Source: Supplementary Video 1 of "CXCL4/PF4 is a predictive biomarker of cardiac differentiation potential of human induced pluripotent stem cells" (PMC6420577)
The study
The authors compare human induced pluripotent stem cell (hiPSC) lines, measure gene expression while the cells are undifferentiated, and differentiate them towards cardiomyocytes as embryoid bodies (EBs, three-dimensional cell aggregates) in suspension culture, using BMP-4 and Activin A among other factors.

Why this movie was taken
It is part of a test of whether the chemokine PF4 (CXCL4) has any function in cardiac differentiation. Undifferentiated hiPSCs were cultured for 2 days before differentiation was induced, either with PF4 (1 µM) or with DMSO as the control. The movie shows the EBs that formed from them. Two panels side by side, labelled in the frames: Control (left) and PF4 (right). The images are greyscale transmitted light; no fluorescent marker is described. The panels differ in background brightness. The hiPSC line, the day of differentiation filmed, the frame interval and the scale are not stated for this movie, and no clock or scale bar is visible in the frames shown.

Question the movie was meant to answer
Do the EBs in each panel contract, and does any movement differ between control and PF4-pretreated EBs in which EBs move, how strongly and how regularly?

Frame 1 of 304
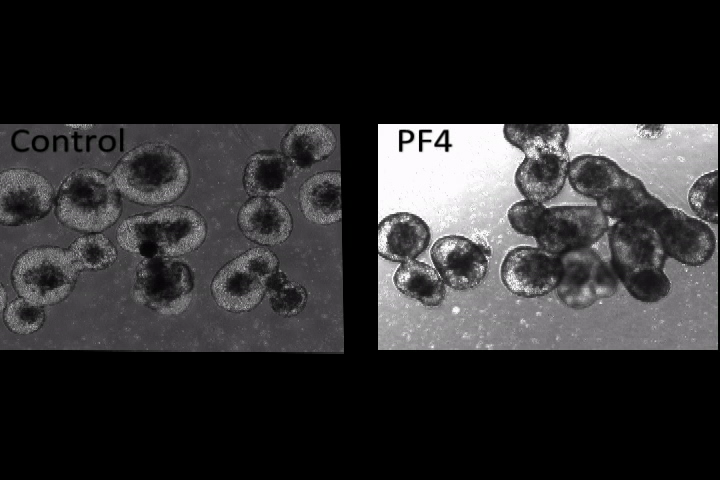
These embryoid bodies are aggregates of hiPSC-derived cells being steered towards heart muscle. BMP-4 and Activin A normally push pluripotent cells into mesoderm, some of which becomes cardiac progenitors and then cardiomyocytes. Once these have sarcomeres, spontaneous depolarisation admits calcium, myosin pulls on actin, and gap junctions carry the excitation to neighbours, so a coupled patch shortens together and tugs the passive tissue around it. The experiment asks whether two days of PF4 before induction changes how many aggregates acquire such tissue, or how well it beats.

In both panels the aggregates are compact and smooth-edged, as expected of cells held together by adhesion. Most have a paler rim around a dark core, where tissue is thicker or denser; dying cells starved of oxygen may contribute, but transmitted light cannot separate these. Many aggregates touch or have fused: controls form pairs and short chains, while PF4 aggregates include a large joined cluster with one paler, more translucent body that may be cystic or out of focus. Joined bodies could pass on excitation, or simply drag each other. Nothing here identifies cardiomyocytes, and a single frame cannot show beating; the darker PF4 tissue also cannot be read as denser, given the different illumination.

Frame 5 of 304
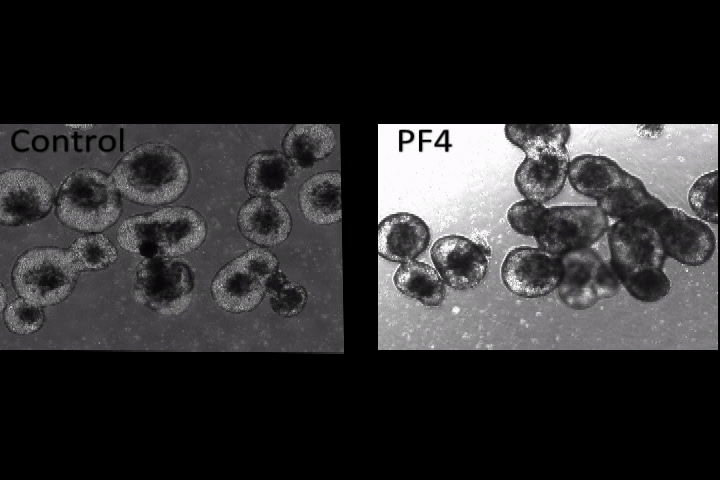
Embryoid bodies in both groups are already in the middle of beats. Among the controls, the three-body chain with the densest cores shortens between frames 1 and 5. Its bodies start within a frame of each other and move in different directions, so the tissue deforms rather than drifts. That near-simultaneity is what calcium-triggered shortening of electrically coupled cardiomyocytes would give, although joined bodies also pull on each other. A second control chain, a large aggregate joined by a neck to a smaller one and touching a small body, is already displaced and still shortening.

With PF4, the two separate aggregates joined by a narrow neck hold a contracted shape. In the fused cluster, the pale body, the rounded aggregate beside it and the upper joined bodies slide back and lose about half of their displacement, so this tissue is probably recoiling from a beat that began before filming.

The movements are small, about 2–3% of a body's width, and easily missed by eye. Control and PF4 tissue both therefore contain contractile patches, and these are in different phases of their cycles.

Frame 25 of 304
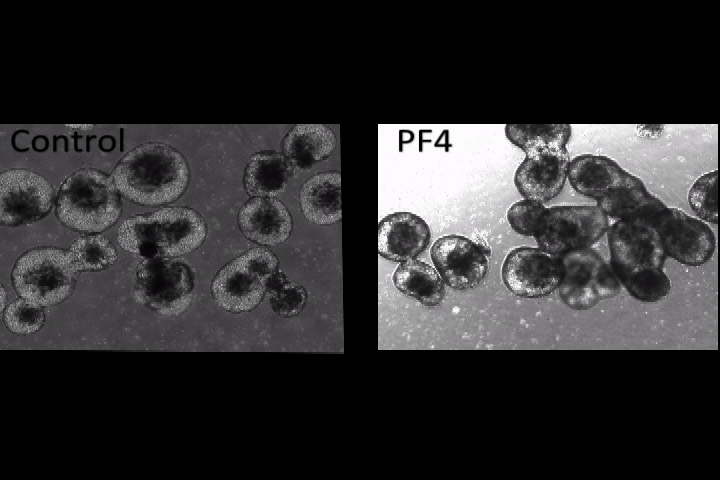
Both groups of embryoid bodies relax over these twenty frame steps, as expected when calcium is pumped back into stores, cross-bridges detach and stretched tissue recoils. The dense-cored control chain recoils first, halfway back by about frame 11–14 and nearly at rest by frame 20. The necked control chain is slower: it goes on shortening to about frame 14, then returns and is still settling at frame 25. Different chains therefore have different contraction kinetics, probably because they hold different amounts or maturities of muscle and different passive loads.

In the PF4 panel, the joined pair holds its shortened shape to about frame 13, is halfway back near frame 17 and almost at rest by frame 25. The pale body and its neighbours in the fused cluster finish their recoil too. Each group thus completes the end of a beat here, and the groups that do not touch relax on separate schedules, which fits an independent pacemaker in each.

Nothing yet separates PF4 from control, because aggregates in both move and recover.

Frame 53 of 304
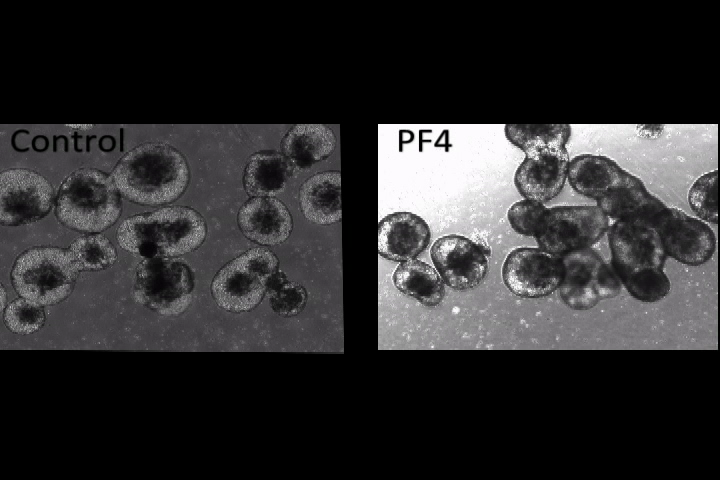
Embryoid bodies in both groups rest for most of these 28 frame steps. After the last recoil ends, near frame 30, the control chains, the PF4 joined pair and the fused PF4 cluster all keep their shapes, with only fine texture flicker. This is the pause between beats, with cytosolic calcium low and most cross-bridges detached, while pacemaker currents slowly depolarise the cells that will fire next. In the fused cluster the core of the central aggregate looks more sharply patterned from about frame 48, but no border moves then.

The pause ends in the PF4 cluster in the last two or three frames. At frames 51–53 the large neighbouring aggregate, the central aggregate, the small attached body and the upper joined bodies all shift by about 1% of a body's width, perhaps earliest in the large neighbour. Movement in so many joined bodies at once looks like the start of a coordinated contraction. The controls and the separate PF4 aggregates stay at rest, so whatever fires the cluster is confined to it.

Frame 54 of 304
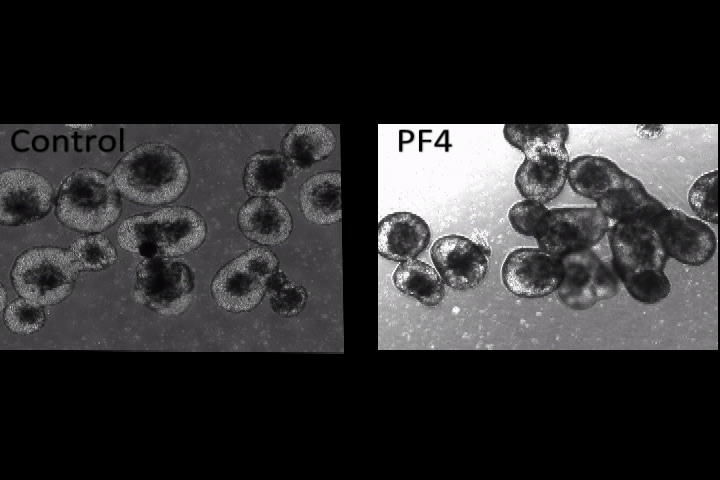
The fused PF4 cluster contracts as a unit. Within this one frame step nearly all of its joined bodies jump together: the central aggregate and the small body attached to it are drawn inward, the central aggregate's upper edge drops away from the medium-filled gap above it, and the large neighbour, the dark lobe, the upper joined bodies and the pale body all move. The central aggregate has already reached its full excursion, about 3% of its width on average, while the pale body is only a little over halfway to the shape it is heading for.

So fast an onset across the whole cluster fits one action potential spreading through coupled cardiomyocytes, with calcium entry triggering shortening almost everywhere at once. In other work, fused heart-cell spheroids become electrically continuous, with action potentials crossing their junctions with little delay [PMC5929561]. Bodies without muscle would also be dragged, so movement alone does not show which ones generate force. The one-frame jump may be exaggerated by video compression.

The separate PF4 aggregates and the controls remain at rest.

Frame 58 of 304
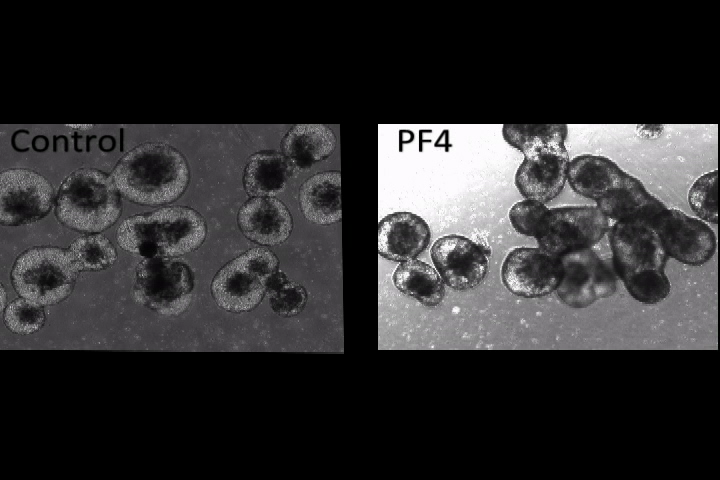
The contraction of the fused PF4 cluster reaches its full extent in most bodies, while the most compliant ones are still moving. The small attached body and the large neighbour are near their maximum by frame 58. The pale body goes on moving, its bright band and lobes sweeping toward the aggregates on its other side and widening the medium-filled gap beside it, and the joined body farthest above the central aggregate also travels further. The central aggregate, first to peak, has already given back a little.

This order, with the central aggregate leading and the pale body following, suggests that stiffer muscle shortens first and the thin or fluid-filled tissue is pulled along, although a slightly later activation of the pale body would look the same. Sustained shortening in the rest of the cluster is expected while cytosolic calcium stays high and myosin keeps cycling on actin.

The joined pair of separate PF4 aggregates and the controls stay at rest, so neither the excitation nor any strong pull extends beyond the cluster.

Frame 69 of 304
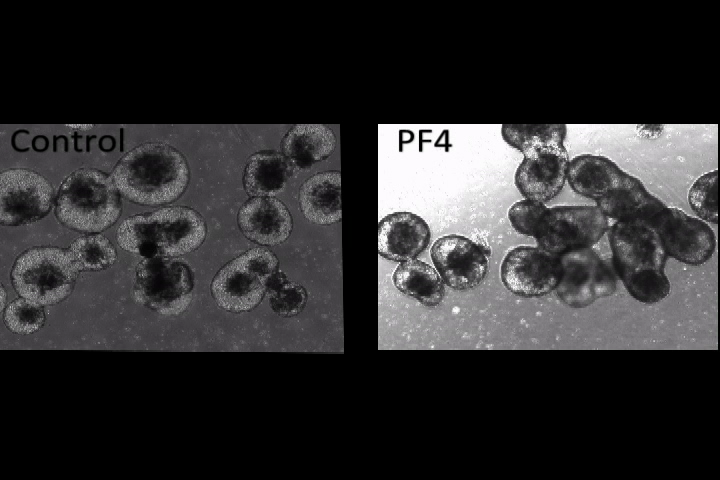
The fused PF4 cluster holds its contraction and then begins to let go, in an ordered way. The central aggregate, the small attached body and the dark lobe give back about a quarter of their displacement by frame 69, as expected when calcium is returned to stores and cross-bridges detach. The pale body peaks near frame 63, displaced by about 5% of its width on average, and has hardly relaxed. The large neighbour stays on a plateau, and the uppermost joined body is still moving toward its maximum.

Joined bodies that begin together but relax at different times probably differ in muscle content, maturity or passive load. Recoil of one body may also let its still-shortened neighbour pull it further, so later displacement need not mean later excitation.

The contraction has now lasted more than 15 frames. At 30 frames per second, which is not stated, that would be about half a second, reasonable for immature cardiomyocytes. The controls and the joined PF4 pair remain at rest.

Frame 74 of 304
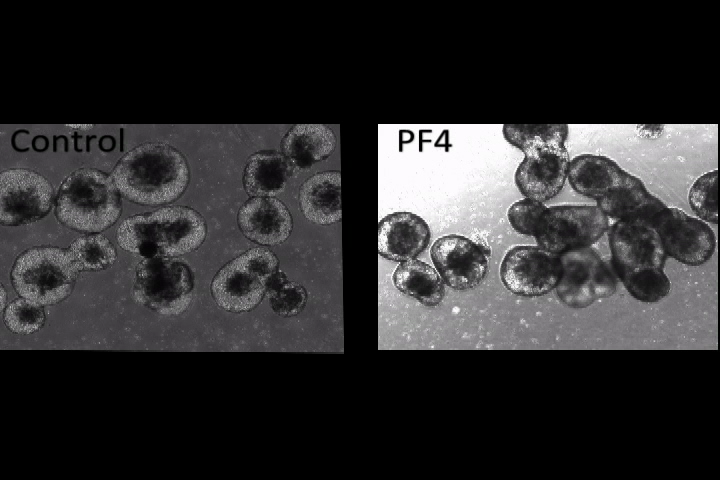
Most of the fused PF4 cluster relaxes during these five frame steps. The central aggregate, the small attached body, the large neighbour and the dark lobe lose about half of their remaining displacement, and the central aggregate's upper edge moves back toward the medium-filled gap above it. This is the recoil that completes a twitch: calcium is pumped out of the cytosol, cross-bridges detach and stretched tissue springs back.

The pale body lags, still holding most of its displacement, and the rounded aggregate beside it is carried slightly further outward, reaching its maximum near frame 73. The late movement probably reflects slower tissue that is still shortened, or load passed on as its neighbours let go. The sharper lobes and rims seen here come with these real shifts, not only from image refresh.

The movement at frame 54 can now be treated as a contraction with a recoil, not drift or a focus change. No second contraction begins in the cluster, and the controls and the joined PF4 pair stay at rest.

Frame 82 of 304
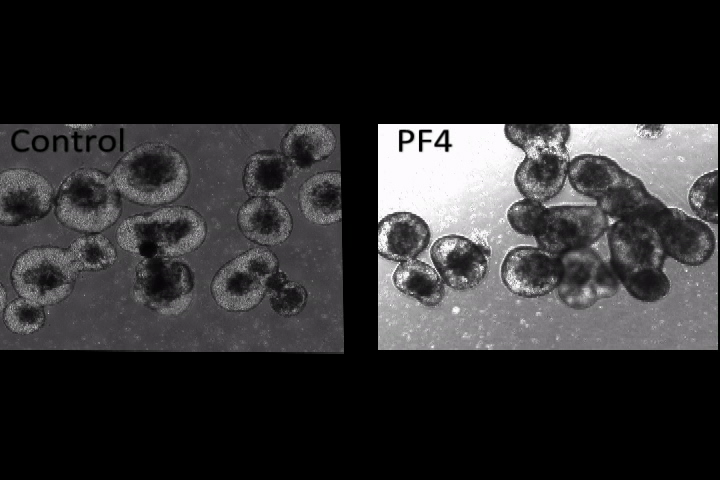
The fused PF4 cluster completes its relaxation, and some controls begin to beat. The pale body loses more than half of its displacement between frames 74 and 82. Its lobes regroup and its free edge becomes scalloped again because it is recoiling, not because it shortens a second time. The uppermost joined body and the aggregate beside the pale body follow the same course. By frame 82 the large neighbour is back at rest. The pale body is thus the last large part to recover, as expected of compliant or slowly relaxing tissue.

Among the controls, the lobed aggregate and the small dark body attached to it contract from about frame 77–78. The small body reaches its peak near frame 80 and the larger one near 82. Their nearly common start fits one excitation reaching both, or one pulling the other. The dense-cored and necked control chains do not move, so this pair fires from its own pacemaker.

Control tissue plainly contains working contractile patches, with smaller excursions than those of the fused PF4 cluster.

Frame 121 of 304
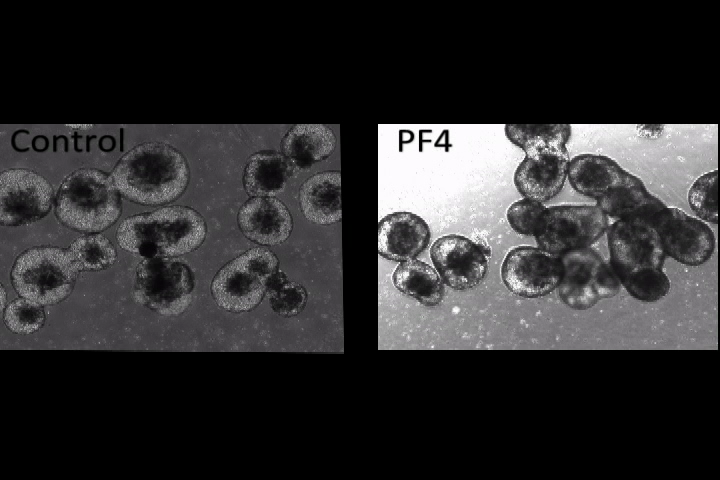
Embryoid bodies in both groups return to rest and then stay there. In the fused PF4 cluster, the pale body and its neighbours finish their recoil by about frame 95–100, and from then to frame 121 their shape is steady. The regrouped, scalloped lobes of the pale body are its relaxed form, so they are not a sign of renewed contraction. The cluster settles about 1% of a body's width from where it lay before the beat, which suggests that the contraction shifted it slightly on the dish.

Among the controls, the lobed aggregate and its small dark companion relax by about frame 98. A rounded control body cut by the edge of the panel shifts weakly from about frame 81 to 100, perhaps a feeble beat.

No contraction occurs near frame 100 or later in this interval. The long pause means that cytosolic calcium has been cleared and each pacemaker is still drifting toward threshold. The joined PF4 pair and the necked and dense-cored control chains, which were contracting at the start, have also stayed quiet for a long time, so their beats are slow.

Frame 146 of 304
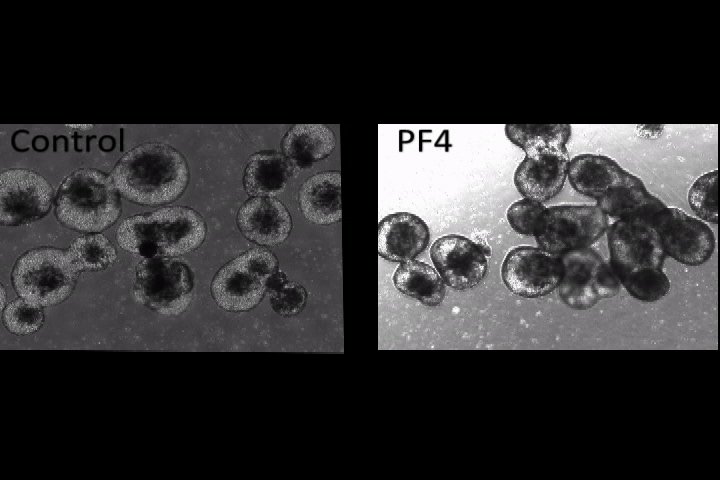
The joined pair of separate PF4 aggregates contracts, and so do three groups of controls. The PF4 pair starts at about frame 132, has almost reached its full shortening by 137 and holds it to 146, with the two aggregates moving differently on either side of their neck. Both start in the same frame, as expected if excitation or pull crosses the neck. The third separate aggregate, which lies against the pair, shifts only slightly and is probably tugged.

Among the controls, the necked chain begins near frame 129 and shortens slowly to about 143–146. The dense-cored chain begins at 133, peaks by 136–139 and is relaxing by 146. The lobed aggregate shifts with the dense-cored chain it nearly touches, and its small dark companion twitches separately at 142.

The fused PF4 cluster remains at rest. Contraction therefore belongs to each joined group, not to the dish as a whole. The control and PF4 starts fall close together, but these are separate recordings, so no signal can have passed between them.

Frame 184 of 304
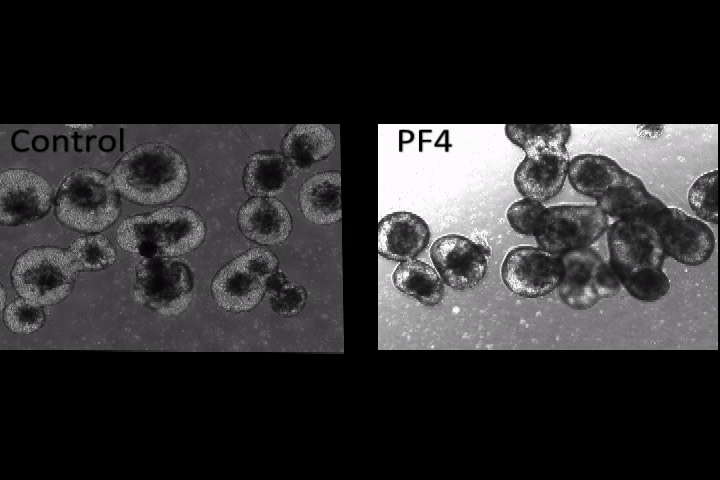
The contracting groups relax, and embryoid bodies in both panels then rest together. The joined PF4 pair holds its shortened shape until about frame 148, is halfway back by 153 and is at rest by about 160. Its contraction therefore lasts some 20 frames at half height. Among the controls, the dense-cored chain is back first, within about 15 frames of its start. The necked chain is slower, halfway back near frames 155–157 and settled by about 165. The lobed aggregate and its small dark companion also recoil.

All return to the shape they had before the beat, which is what relaxing muscle attached to elastic tissue should do and what drift would not. From about frame 165 to 184, control and PF4 bodies alike are still, in the calcium-cleared pause between beats. The fused PF4 cluster has stayed at rest through the whole interval, although its neighbours in the dish fired.

Beating is thus present in separate PF4 aggregates and in controls. The PF4 pair holds its contraction longer than the dense-cored controls, but the necked controls hold theirs at least as long, so this is not a clear PF4 effect.

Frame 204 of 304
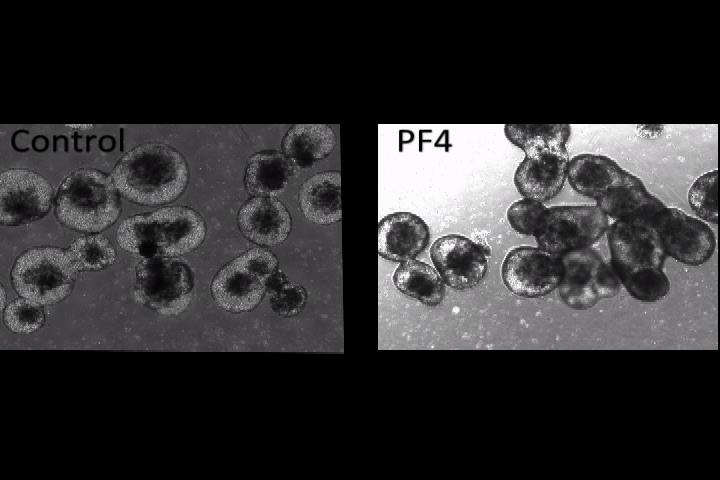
Embryoid bodies in both groups rest for most of these twenty frame steps, and three groups then fire almost together. A brief up-and-down jitter in the controls near frames 185–198 is shared by every control body, so it belongs to the recording and is not contraction.

From frame 202 the joined PF4 pair contracts again, about 70 frames after its last start, both aggregates moving with the same pattern as before. In the controls, the dense-cored chain contracts from frame 202–203, also about 70 frames after its last start. Repetition of the same deformation is what a pacemaker driving a fixed patch of muscle should give. At 30 frames per second, which is not stated, this would be a little over two seconds, within the wide range of 0.3–7 seconds recorded from beating clusters of hiPSC-derived embryoid bodies [PMC3396384].

At frame 204 the central aggregate, the large neighbour, the small attached body and the upper bodies of the fused PF4 cluster shift by about 1% of their width. After a long rest, the cluster is probably starting another contraction.

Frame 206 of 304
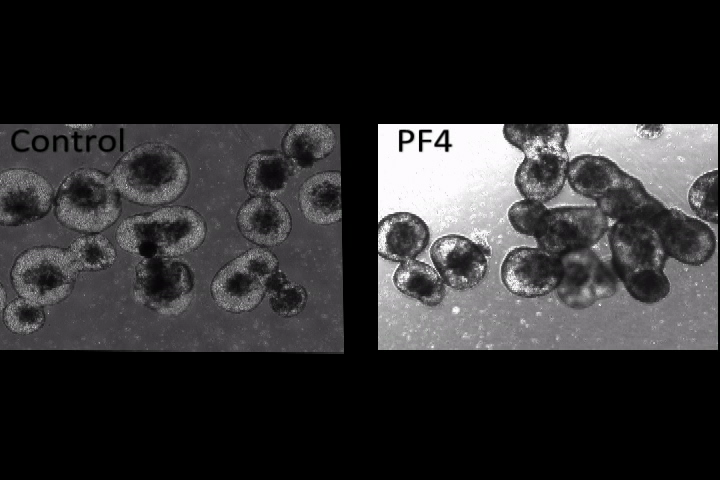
The fused PF4 cluster contracts a second time. Between frames 204 and 206 nearly all its joined bodies move: the central aggregate's upper edge drops from the medium-filled gap above, the small attached body is drawn in, and the large neighbour, dark lobe and pale body shift, with the pale body again lagging. The extent and pattern match the contraction at frame 54, so the same tissue appears to have been activated by the same route. Such a repeat is good evidence for beating muscle.

It is a real second beat and not replayed footage, because the joined PF4 pair is contracted now but was at rest at frame 54. The two cluster beats lie about 152 frames apart, roughly five seconds if shown at 30 frames per second.

The joined PF4 pair is also close to its full shortening, and the dense-cored control chain is at its peak, with the lobed control aggregate beside it slightly pulled. Contraction in the controls rules out the view that only PF4 tissue beats. The cluster's movement is the largest in either panel.

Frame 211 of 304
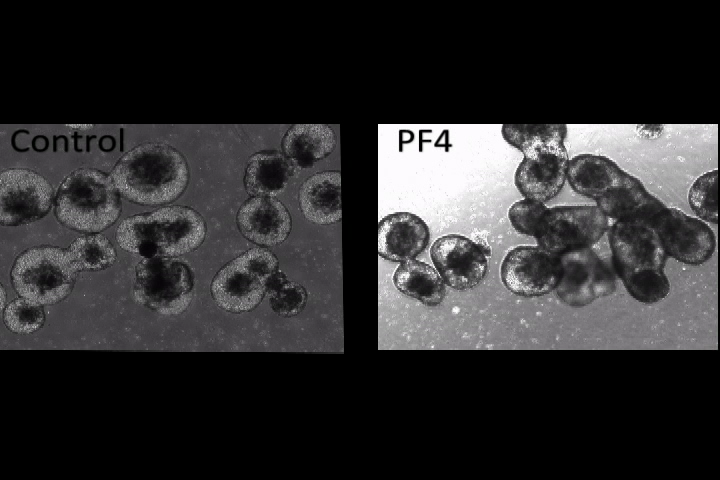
The fused PF4 cluster reaches and holds full contraction. The pale body moves furthest, close to its maximum by frame 209, and the uppermost joined body is still travelling at frame 211, while the central aggregate and dark lobe have peaked and begun to give back slightly. This repeats the sequence of frames 54–58: the central tissue leads and the pale body follows. Sustained shortening fits cytosolic calcium that is still high, with cross-bridges continuing to cycle.

The same ordering on two beats suggests a fixed route, either of excitation or of mechanical pull through the contacts, since random rocking would not reproduce it. Movement alone still cannot tell whether the pale body contains muscle.

The joined PF4 pair also holds its contraction. In the controls, the dense-cored chain passes its peak near frame 207–208, and the lobed aggregate next to it is still displaced in the same direction, as if pulled. Two PF4 groups and one control chain are therefore contracted at the same time, although none of them touches another.

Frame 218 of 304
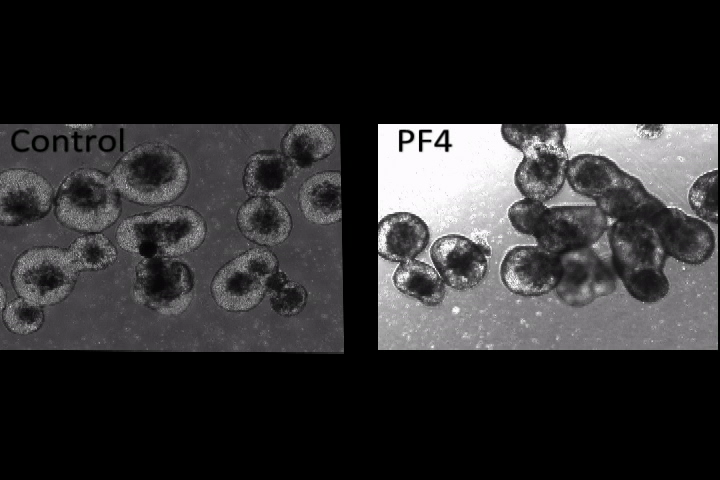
The fused PF4 cluster stays contracted, and a new wave of control bodies begins to beat. In the cluster, the pale body and the large neighbour hold their displacement to frame 218, the uppermost joined body reaches its maximum, and the central aggregate and small attached body relax a little. The plateau is thus long, over ten frames in most bodies, and relaxation again starts in the central tissue. The joined PF4 pair is also still shortened but starting to release.

Among the controls, the dense-cored chain is past halfway in its recoil. The necked chain starts to shorten at about frame 213, its smaller member first, and the lobed aggregate with its small dark companion contracts at 214–216. A rounded body cut off by the panel edge moves weakly from 214. The lobed aggregate now moves in a different pattern from the one it showed while the dense-cored chain pulled it, so this second displacement is probably its own beat.

Control bodies are clearly beating, in groups that fire on their own schedules.

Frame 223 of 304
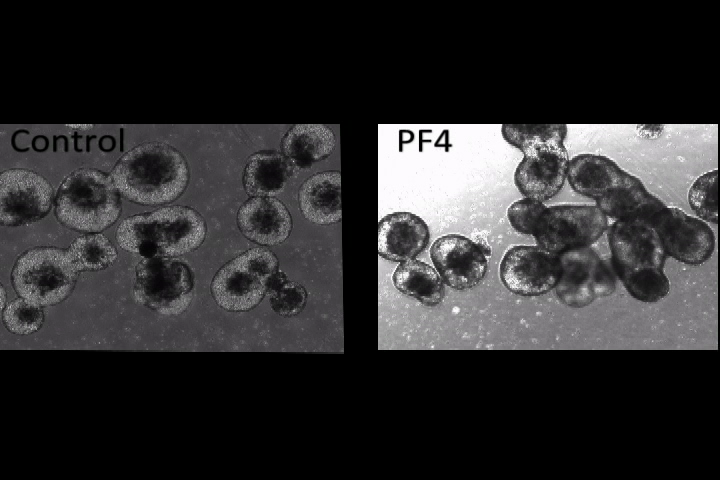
The fused PF4 cluster begins to relax, led by its central tissue. Between frames 218 and 223 the central aggregate, the small attached body and the dark lobe fall to about half of their peak displacement or just above it, and the central aggregate's upper edge returns toward the medium-filled gap above it. The pale body has hardly recoiled, and the rounded aggregate beside it is still moving outward. The recoil follows the same order as in the first contraction, as expected when calcium is cleared first where shortening began, or when slow or compliant tissue lags behind.

The joined PF4 pair is also halfway back by about frame 223–224. Among the controls, the dense-cored chain is nearly at rest and the small dark companion of the lobed aggregate has recoiled. The necked chain is still shortening toward its peak, moving inward around its neck.

Tissues that differ in stage at one moment show that several independent pacemakers are at work. The necked controls shorten slowly, taking more than ten frames, whereas the PF4 cluster took about three.

